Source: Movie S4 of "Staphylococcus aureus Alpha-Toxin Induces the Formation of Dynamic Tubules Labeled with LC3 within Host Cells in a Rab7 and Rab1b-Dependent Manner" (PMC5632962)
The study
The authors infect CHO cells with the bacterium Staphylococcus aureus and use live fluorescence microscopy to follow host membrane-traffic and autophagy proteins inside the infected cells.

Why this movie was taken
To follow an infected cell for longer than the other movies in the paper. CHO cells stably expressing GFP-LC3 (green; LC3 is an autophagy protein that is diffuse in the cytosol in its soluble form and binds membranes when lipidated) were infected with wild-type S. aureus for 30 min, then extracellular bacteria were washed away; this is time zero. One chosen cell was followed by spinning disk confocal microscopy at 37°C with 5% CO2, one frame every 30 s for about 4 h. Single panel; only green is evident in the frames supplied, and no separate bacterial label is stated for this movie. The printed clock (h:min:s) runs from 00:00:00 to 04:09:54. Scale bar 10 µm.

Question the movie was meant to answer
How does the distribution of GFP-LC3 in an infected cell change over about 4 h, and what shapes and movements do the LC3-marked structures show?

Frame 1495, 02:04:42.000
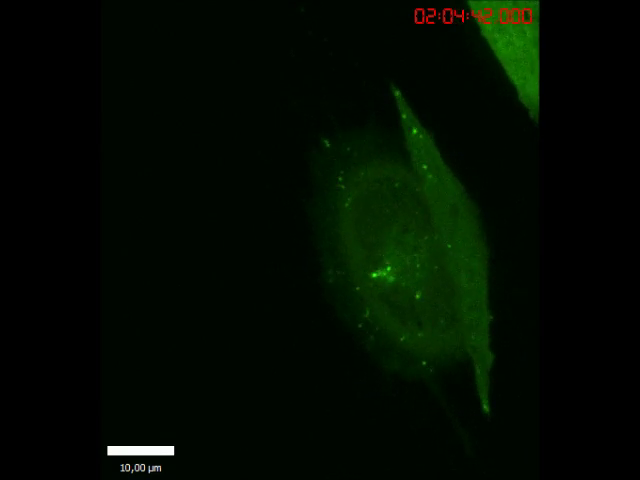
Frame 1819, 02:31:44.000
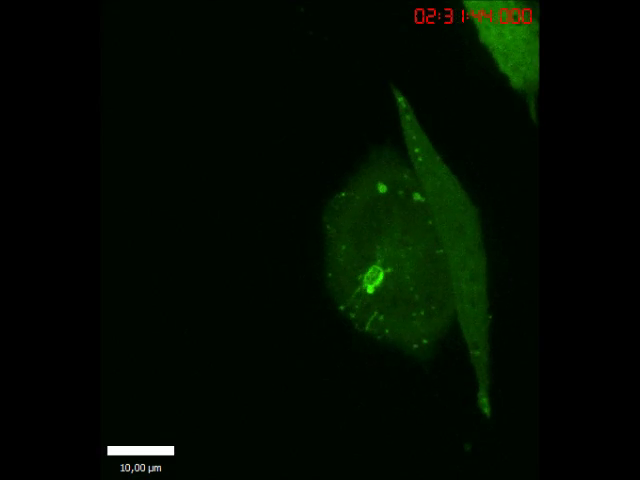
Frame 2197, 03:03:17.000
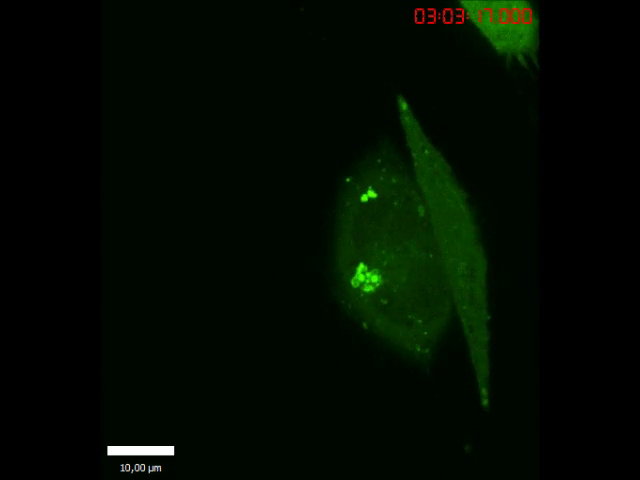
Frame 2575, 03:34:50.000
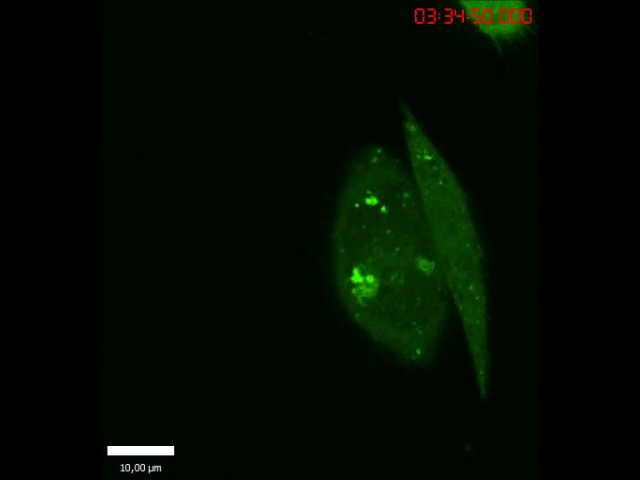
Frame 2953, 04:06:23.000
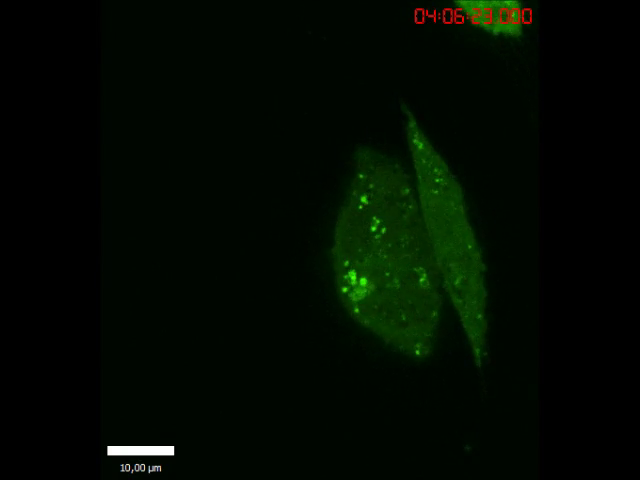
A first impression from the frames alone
One smooth tubulating vacuole changes into a grape-like cluster of roughly 1 µm LC3 rings as long tubules stop. Seen: a single rim with short tubules at about 157 min becomes scalloped by about 164 min and is a cluster of small rings and bright units nearly 5 µm across by 171-179 min, while its signal rises. No long tubules form afterwards. Inference: a communal vacuole may divide into tight individual compartments around single cocci, or separate phagosomes may gather beside it. Membrane once held in tubules could have been used to wrap bacteria. The coincidence of tubule arrest and subdivision is not explained by the background.

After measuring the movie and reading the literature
Bacterial vacuole becomes a brighter honeycomb cluster
In one cell infected with Staphylococcus aureus, a compartment marked by the autophagy protein LC3, already divided into small chambers, becomes a larger and brighter honeycomb-like cluster after the long tubules have gone, a change of form the source paper largely shows.

The first reader saw one smooth LC3 vacuole become a grape-like cluster as tubules stopped, and suggested division into compartments with re-use of tubule membrane.

Two tests the idea needs cannot be run: there is no bacterial label and no depth information. A third, whether growth lies outside the old outline, was run again with registration and weakened my first reading. At best fit, at least 41% of the added signal lies outside the old outline; without registration all of it does. Lateral addition is therefore possible but not shown as the main process.

The change of form itself is real, in 1 compartment of 1 cell. It is oval at 150-160 min, angular by 162 min, gains loops on its left from 165-169 min, and is a cluster by 171-179 min. Signal rises about 50% and the outline 1.2 to 1.3-fold while a neighbouring cell stays constant.

It did not start as one smooth vacuole. About four lumens of 1.2 µm are present at 153-157 min, as at 171-180 min. Against this, the count dips to about two at 166-170 min and then recovers, which could be rotation, focal drift or true subdivision. The counter also misses very small rings.

The tubule link is weak. Long tubules ended near 120 min, central LC3 almost vanished at 130 min, and a new oval body with short tubules under 8 µm followed; these had gone by about 166 min. So short tubules end near the change of form, but the main arrest came about 40 min earlier. In 2 of 3 other movies ring clusters coexist with tubules; none of the 3 is long enough to show the transition. In this cell 1 of 3 other LC3 bodies also became a bright lobed cluster.

The source paper gives the main result. By 4 h tubules are gone and bacteria-holding phagosomes are 'honeycomb-like', and Fig. 8A prints this cell as an oval at 2:30 and a cluster at 3:00. Grape-like LC3 vacuoles assembling live are known for group A Streptococcus, and repeated LC3 recruitment for M. tuberculosis.

Seen: an already chambered body becomes a larger, brighter cluster. Untested: what the rings contain, whether they divide or gather, and any cause. I put gathering with brightening at 40%, rotation or focus at 30%, subdivision at 20%, empty autophagosomes at 10%. What is left as new is the minute-scale course in one cell, including an LC3 gap and return that would need labelled bacteria and z-stacks.

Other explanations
1) Rotation, flattening or focal drift of a three-dimensional cluster, with LC3 brightening: about 30%. For: lumen dip and recovery, signal fall to 0.82 then rise, knob moving round the edge, sharpness drift. Against: area still 1.2-fold larger; cell outline already stable.
2) Internal subdivision of a communal vacuole: about 20%. For: lumens rise from 2.2 to 4.0 between 166 and 180 min, most of the gain can lie inside the old outline, ring size suits one or two cocci. Against: four lumens were already there at 153-157 min, of the same size.
3) Autophagosomes without bacteria gathered there: about 10%. For: no label here. Against: labelled honeycombs in the paper hold bacteria.
Tubule membrane re-used for wrapping (a possible source for 1-3, not exclusive): under 5%. Against: long tubules were gone about 40 min earlier, LC3 fell to near zero at 130 min, clusters coexist with tubules in 2 of 3 other movies. LC3 signal does not measure membrane.

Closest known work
Nearest: PMC5632962 (source, opened): same order, tubules then honeycomb, in Rab7 fixed time points, and this same cell in Fig. 8A. Left as new: only the minute-scale course in one cell.
PMC2777386 (opened, passages): live GFP-LC3; group A Streptococcus chains assemble into grape-like vacuoles whose boundaries later vanish. Same form, by assembly; other bacterium.
PMC11731705 (opened, passages): M. tuberculosis vacuoles gain, lose and regain LC3; nearest to the gap and second wave; here no bacterial label.
PMC12077215 (opened, passages): Salmonella vacuoles divide with the bacterium; precedent for subdivision, no S. aureus test.
PMC8013776 (opened, passages): same group, S. aureus phagosomes with PKCα or LC3 at 4 h; no such transition in the passages read.
PMC4035314 (opened, two passages): S. aureus in LC3 vesicles; no dynamics found there.

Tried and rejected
The claim '92% of growth is lateral' is withdrawn: unregistered, and the registered test gives at least 41%. First tubule measure included compartment edges; second missed faint tubules seen at 157-159 min; a lower threshold with an elongation test was used. Blob-maxima counts were noisy. Bleaching as a cause of the rise rejected: neighbour median flat. Duplicate file frames were removed before the time-course measurements; the lumen counts sampled every sixth file frame.

